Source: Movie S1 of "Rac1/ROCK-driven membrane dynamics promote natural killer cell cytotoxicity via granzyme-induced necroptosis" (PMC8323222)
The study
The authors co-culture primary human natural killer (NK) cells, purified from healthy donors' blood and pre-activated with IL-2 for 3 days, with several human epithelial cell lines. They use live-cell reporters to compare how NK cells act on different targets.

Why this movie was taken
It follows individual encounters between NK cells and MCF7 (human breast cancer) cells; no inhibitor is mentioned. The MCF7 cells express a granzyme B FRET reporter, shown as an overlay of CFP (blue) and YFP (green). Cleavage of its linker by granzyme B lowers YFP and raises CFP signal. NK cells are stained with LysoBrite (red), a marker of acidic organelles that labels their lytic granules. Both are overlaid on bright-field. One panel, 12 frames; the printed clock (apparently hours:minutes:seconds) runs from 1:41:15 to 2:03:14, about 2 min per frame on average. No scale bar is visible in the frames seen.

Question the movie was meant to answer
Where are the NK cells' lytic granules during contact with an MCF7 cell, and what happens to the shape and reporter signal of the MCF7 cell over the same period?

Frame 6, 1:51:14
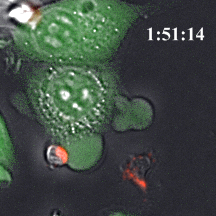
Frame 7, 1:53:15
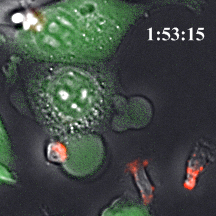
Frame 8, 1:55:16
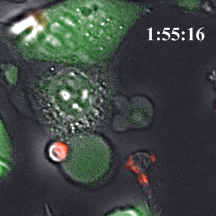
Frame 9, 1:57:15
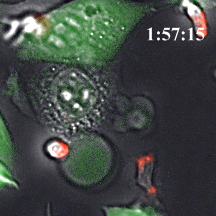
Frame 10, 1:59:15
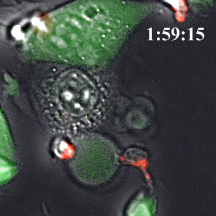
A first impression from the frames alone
The bleb next to the killer NK cell loses its reporter last. If perforin opened only the membrane under the NK cell, the bleb formed there should drain first. Instead the frames show the thin cytoplasm and the distant side bleb fading by 1:53-1:55, the nucleus next, and the large synaptic bleb last. Three explanations are possible. (a) Leakage is spread over the whole cell and its rate follows the local surface-to-volume ratio, so thin sheets and small blebs empty before a large sphere; slow nuclear exchange would fit too. (b) The bleb has a narrow or sealed neck. (c) The main leak is a secondary rupture in the cell body, such as NINJ1-type plasma-membrane rupture, rather than the perforin site. The order of loss is seen; the cause is inference. Bleb thickness exaggerates the remaining brightness, but not the delay relative to the bleb's own first value.

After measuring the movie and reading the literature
Swollen bubble beside killer cell fades last
In one breast cancer cell burst by a natural killer cell, the big bubble beside the killer stays bright longest, but the bubble is also getting thicker and the movie hides weak signal, so its late fading does not show where the cell leaks.

The tests that would decide the cause (raw fluorescence, z-stacks, bleb-neck bleaching, dye entry) cannot be run on this movie. What follows is about one cell.

A natural killer cell docks at the lower tip of an MCF7 cell with its granules toward it. By the next frame (1:51) the tip is a smooth bubble and the green reporter begins to vanish. The first reader noticed that this bubble goes dark last. That is correct: thin cytoplasm and the side bleb halve within about 2-3.6 minutes, the nucleus in 4.7, the synaptic bleb in 9. An untouched neighbour stays flat.

The meaning is less clear. The reader argued that thickness cannot affect the delay relative to the bleb's own first value. But the bleb's thickness changes: its radius grows about 1.4-1.5-fold, and its summed green rises by about a quarter on the raw display while the body loses over half; with display corrections the rise is 11-49%. Dividing by diameter brings the half-time to about 6 minutes. Weak signal is also cut to zero on a nonlinear scale, so thin regions seem to empty early.

These corrections shrink the delay but do not clearly remove it. Across 15 display settings the corrected bleb is still last in 12, by 0.6-1.8 minutes after the nucleus, less than one frame; in the three others, which lie nearest the fitted background, the order is lost. One shared decay, which the reader said would refute the idea, is therefore neither excluded nor shown.

The order also does not locate the leak. A soluble protein mixes through a connected cell in seconds (general knowledge), so a hole at the synapse need not empty that bleb first. A true delay would point instead to restricted exchange at the neck; that is untested, and the early filling shows that the neck was open at first.

No other movie can test this (0 of 3). Of two other leaking cells in figure stills, one agrees and one does not. In Fig. 1b an MCF7 cell keeps a lateral bleb longest, with no killer visible. In Fig. 4b a rounded SMMC-7721 has a bleb dimmer than its thick body, as optical depth predicts. Fig. 4a is the same event as the movie. The text passages read describe blebs, leakage and possible osmotic enlargement, not the order.

The nearest paper opened follows nuclear protein leaving necroptotic cells over minutes to hours, without blebs or killer cells. Ten searches of open abstracts found no report of this order, a weak negative. I rate it a real, mostly ordinary effect, worth one z-stack with bleb-neck bleaching.

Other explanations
(1) Narrow or partly sealed bleb neck, true retention: about 0.25; untested (needs FRAP). For: corrected lag persists in 12 of 15 settings; Fig. 1b. Against: content rises to f8, so it was connected then; lag behind the nucleus is under one frame; Fig. 4b does not show it. Later closure not excluded.
(2) Surface-to-volume scaling of leakage spread over the whole membrane: about 0.12; untested. For: thin sheets and small side bleb fade first. Against: connected compartments should equilibrate unless necks restrict them; clipping gives the same order.
(3) Main rupture in the cell body (NINJ1- or MLKL-type): about 0.05; untested. Loss appears on several sides at f6, but no rupture site, dye or perturbation. Fig. 4c shows diffuse PI then nuclear staining, no resolved entry point.
(4) Bleaching, gross focus change or FRET cleavage as main cause: about 0.03. Neighbour flat; no blue gain.

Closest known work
Nearest paper opened outside the source: PMC6203740 (passages): single-cell necroptosis imaging; nuclear HMGB1-mCherry leaves in a burst (about 7 min) or sustained (about 109 min). Same: minute-scale loss from a compartment after lysis. Differs: no killer cell, no bleb compartment. Left as new: only the order with the synaptic bleb last, in one movie cell.
PMC8323222 (source, opened): the event is pictured, the order not described.
PMC10657445 (keyword look, a check, nothing on blebs; abstract): swelling activates NINJ1.
PMC12779560 (abstract only): SIGLEC12 and necroptotic rupture; ballooning without it.
PMC3171411 (abstract only): perforin and lack of PI uptake.
Ten searches found no report of this order; open-access titles and abstracts only.

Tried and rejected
Censored-Gaussian fits on raw display values went strongly negative in dim regions because the display is nonlinear; gamma and offset scans used instead. Free-centre circle fits gave only 1.13x radius growth (23.0 -> 26.1 px), against the 1.4-1.5x I use; they were biased by the NK cell and a short arc, and radial edges and the frames support the larger value. Fixed ROI for Movie S2 blebs missed the moving blebs; not used. Blue-channel test for cleavage: no gain. Splicing: none seen by eye, not formally tested.

